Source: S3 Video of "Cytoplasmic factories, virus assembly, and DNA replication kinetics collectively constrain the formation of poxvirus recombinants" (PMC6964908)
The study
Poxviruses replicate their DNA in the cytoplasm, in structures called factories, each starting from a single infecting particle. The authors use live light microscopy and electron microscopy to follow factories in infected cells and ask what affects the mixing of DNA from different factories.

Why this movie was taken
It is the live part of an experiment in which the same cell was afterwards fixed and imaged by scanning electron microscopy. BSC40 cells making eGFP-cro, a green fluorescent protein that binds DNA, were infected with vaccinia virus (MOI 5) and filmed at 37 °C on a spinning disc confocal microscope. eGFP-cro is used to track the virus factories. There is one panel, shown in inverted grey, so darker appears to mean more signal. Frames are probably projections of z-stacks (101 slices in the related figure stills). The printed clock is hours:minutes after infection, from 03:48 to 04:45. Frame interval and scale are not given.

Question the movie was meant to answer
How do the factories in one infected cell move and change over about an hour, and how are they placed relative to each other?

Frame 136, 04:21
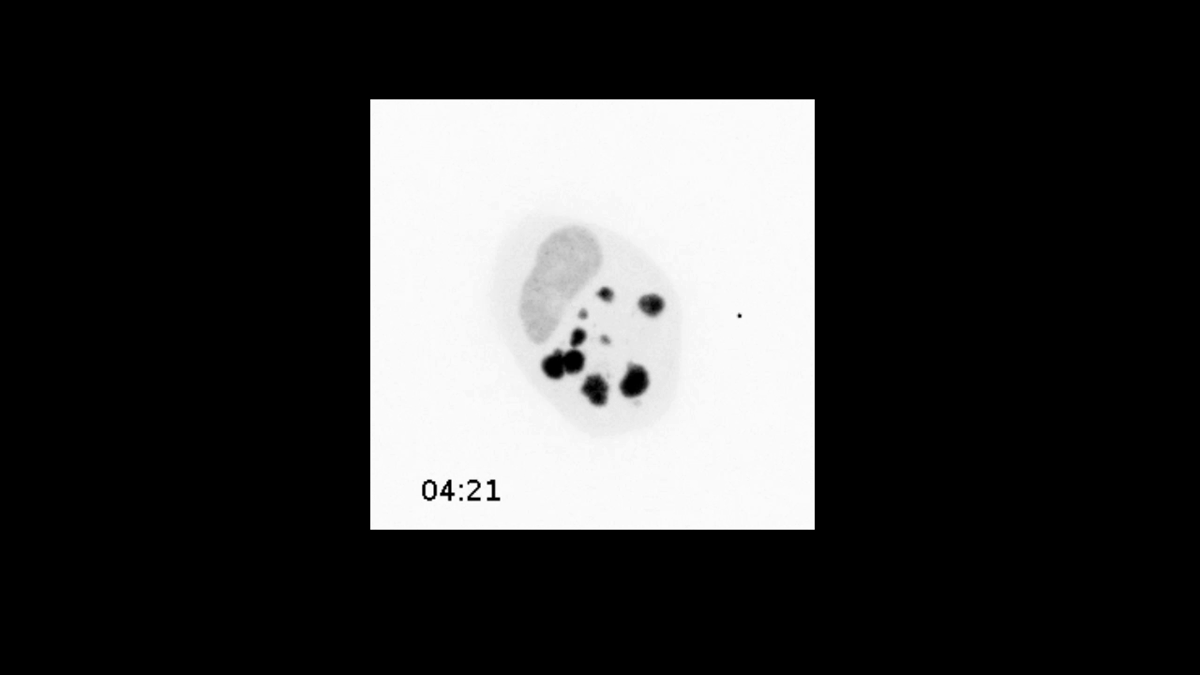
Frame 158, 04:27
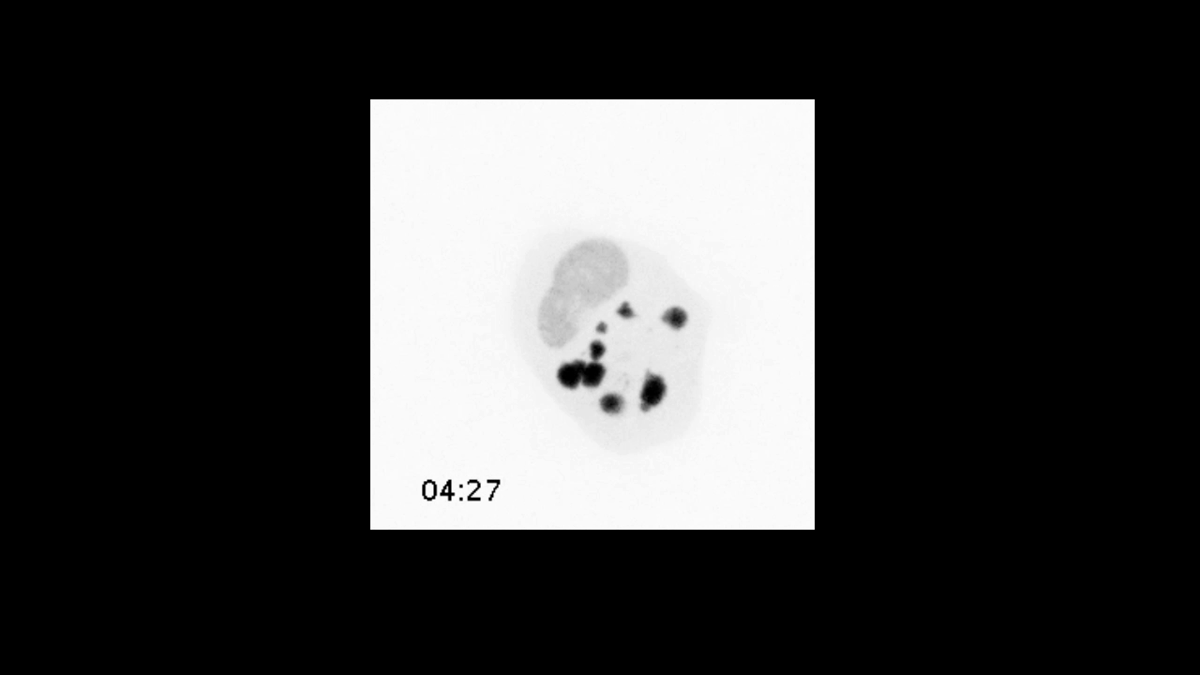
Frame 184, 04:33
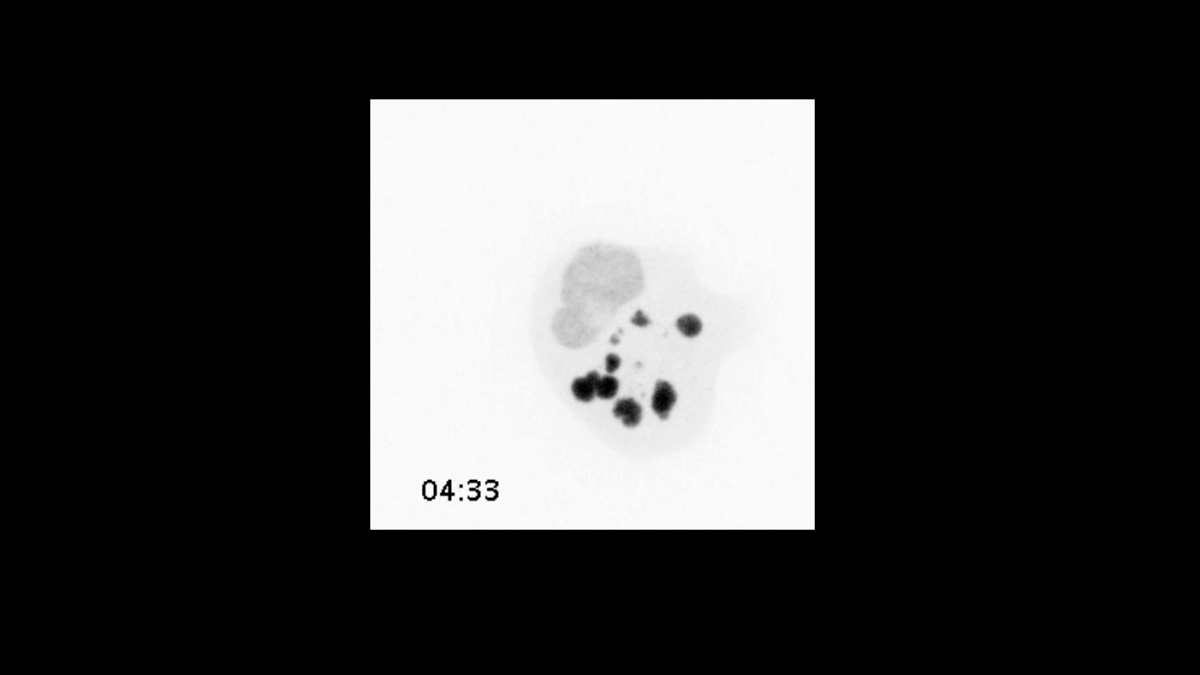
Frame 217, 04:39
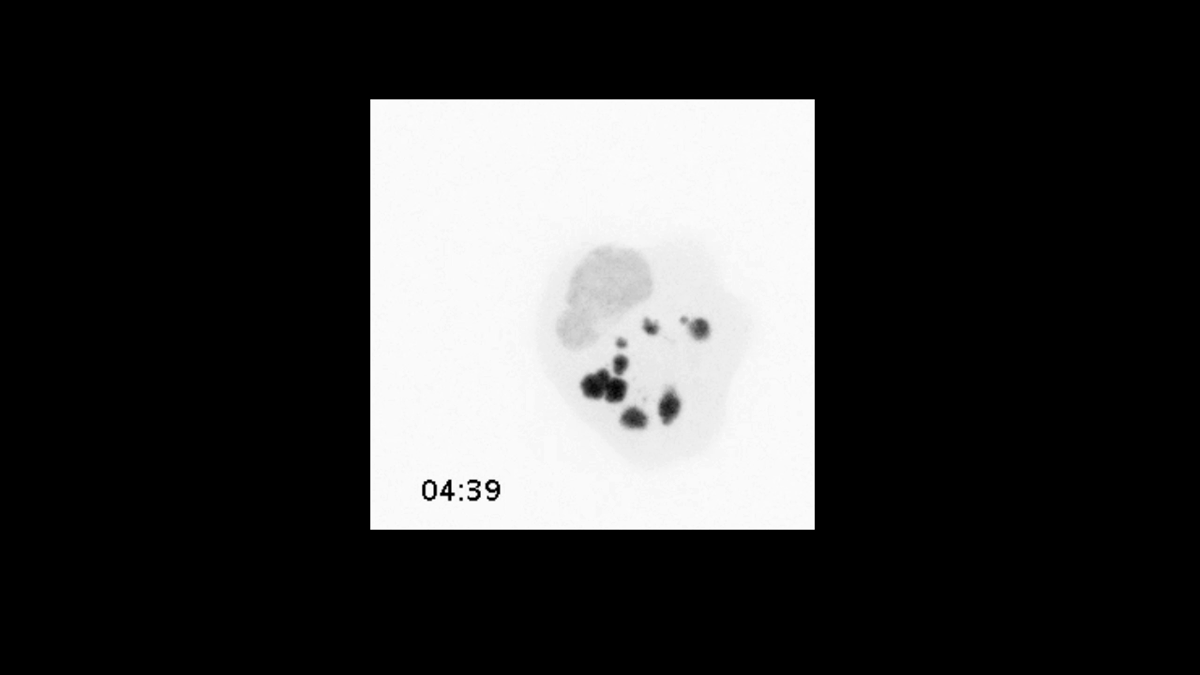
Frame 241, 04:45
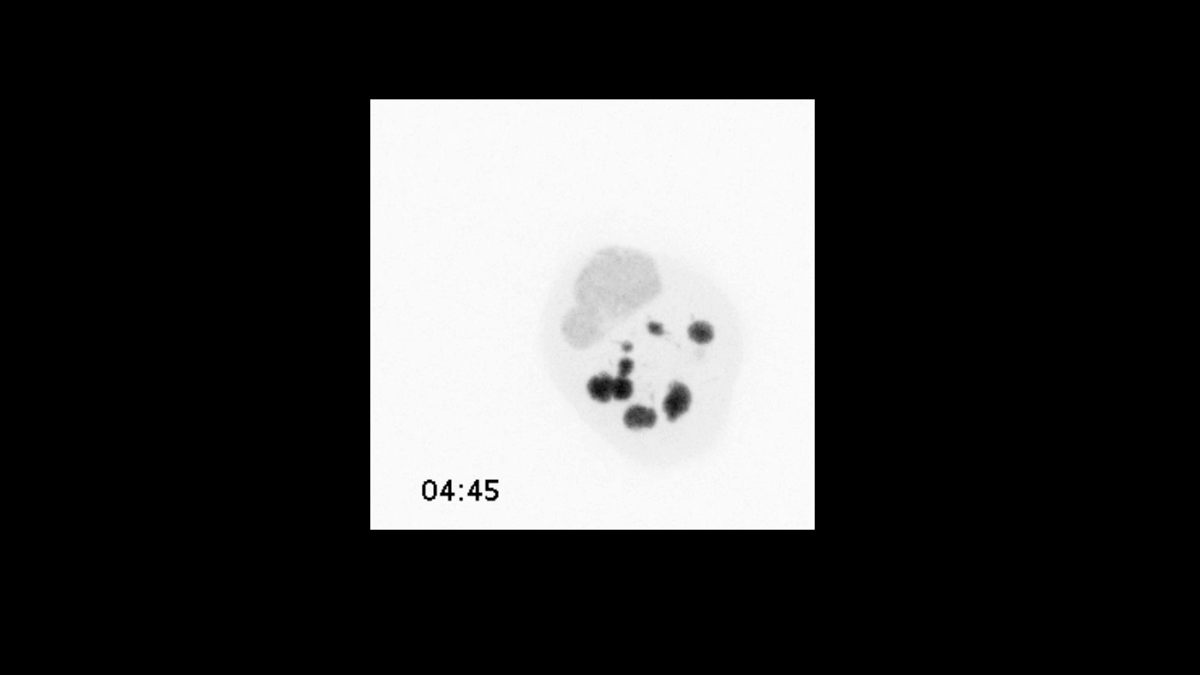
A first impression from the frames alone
Fine eGFP-cro threads leave small factories late in the movie. A faint thread runs from the small factory toward the edge factory at about 04:36 to 04:45, and a second one leaves the small body near the nuclear waist at 04:45. Precursors may exist: a minute speck sits beside the small factory from 03:48, a short faint filament lies near it at 04:09, and a faint spot lies between it and the edge factory around 04:30 to 04:33. Because eGFP-cro binds DNA, the threads may be viral DNA strands drawn out along a cytoskeletal track. They could carry DNA between factories that never touch as whole bodies, a route to mixing other than fusion. The large factories show no comparably clear threads, so only small or loosely bounded factories may shed DNA. Alternatives are eGFP-cro on a cellular structure, or motion smear during z acquisition.

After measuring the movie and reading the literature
Faint threads beside poxvirus DNA factories
In two of four filmed cells, a compact vaccinia DNA factory carried a faint beaded thread about two micrometres long for at least 9 minutes in one cell and on and off over about 24 minutes in the other, and no thread was seen to reach another factory.

Vaccinia virus copies its DNA in compact cytoplasmic factories, and DNA from two viruses is thought to mix only when factories collide and fuse. The first reader saw fine threads leaving small factories late in this movie and proposed viral DNA drawn out along tracks. The tests that would decide this (DNA label, microtubule label or drug, uninfected control, EM at the thread) cannot be run on these files.

The main thread is there. The file holds 20 separate exposures. In the last four, over nine minutes, a faint beaded line leaves the small factory beside the nucleus toward the edge factory. In each, none of 200 random cytoplasmic sites matched its contrast. It is about 2.3 um long on a scale inferred from Fig 7B. A second thread, on the small body near the nuclear pinch, appears in one exposure only.

Smear or compression is unlikely: the geometry recurs, the line is just visible in the published stills, and one optical slice shows the factory drawn to a point on the same side.

Is it joined to its factory? Compared with other directions around that factory, signal along the path is raised in all four exposures, convincingly in two. In a second cell, S4, a bead stands off a factory in 7 of 27 exposures (about 04:15-04:39) and is gone by 04:43. There it is clearly joined in 3 of 7; in the other four the gap is at or near background. S2 is too noisy to test, and S1 shows nothing at its coarse scale. So the count is two cells of four.

Two of the reader's details weaken. A large factory also shows a blunt spur, and 'late' is unsafe because a rod lies beside the small factory at 04:09.

A drawn-out strand of factory material is my best guess, about 0.45. A tiny satellite body beside the factory is a close rival, about 0.32, and favoured by the S4 gaps. A labelled mitochondrion remains possible. Direction is unknown, since a spot precedes the line in S3. Microtubule pulling is untested. Transfer between factories has no case: the tip stays at least about 1.6 um short of the edge factory in all four exposures.

The paper does not mention these threads in its text, or in Figs 6, 7, 8, 10, 11 or S1 Fig. The nearest result opened is rabies factories ejecting nucleocapsids. I found no report of such threads, but the group's 2010 factory paper was unavailable. The raw z-stacks and serial EM of these two cells are the next place to look.

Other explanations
(1) A tiny satellite body (small genome-containing body or fragment) beside a factory, at times blurred into it; about 0.32. For: dark distal bead, spot before line in S3, gap at or near background in 4 of 7 S4 exposures, and a small body merged with that S4 factory just before. Against: raised signal along the whole path at 04:39 and 04:45 in S3 and in 3 of 7 S4 exposures. (2) eGFP-cro on a cell structure such as a mitochondrion (mtDNA), ER or cytoskeletal bundle; about 0.15. For: size and beading fit a mitochondrion; the SEM shows many elongated ones in this region. Against: only one or two are marked and they lie on factories. (3) Motion smear or projection; about 0.05. Against: same geometry in several stacks, round neighbours not smeared, pointed factory in a single slice. (4) Noise or compression; about 0.03. Against: 0/200 random sites in each S3 exposure and visible in the published stills.

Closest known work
Nearest opened: PMC5498545 (passages), rabies Negri bodies eject nucleocapsid dots, microtubule-independently, which then travel on microtubules. Same: viral genome material leaves a live cytoplasmic factory. Differs: RNA virus, detached dots; no persistent thread that shortens in the passages read. PMC7760631 (passages), ANCHOR-tagged vaccinia: many faint DNA spots outside saturated replication centres, about 21 h after infection. Differs: free particles, late. PMC4985154 (keyword search), same group's cro live imaging: no passage on threads, tethers or protrusions; its figures and movies not viewed. PMC9415595 (passages), same group's review: mixing by collision and fusion. Not available: the 2010 factory paper (reference 28). Left as new: a thread on a DNA-virus factory that persists over several exposures, in 2 cells.

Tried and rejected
Noise/compression: rejected. Bridge to a second factory: rejected, gap stays 13.5 px in three of four exposures and wider (21.9 px) in the fourth. Always attached: not upheld in S4, 3 of 7 clear. Exclusive to small factories: weakened. Strictly late: weakened. S2 as a test: failed, null as high as 26. S1: nothing seen by eye. EM check: published SEM too coarse at the thread; S1 Fig shows another factory without extensions. One script returned no output and was replaced by a check. Eight literature searches found no report of such threads.

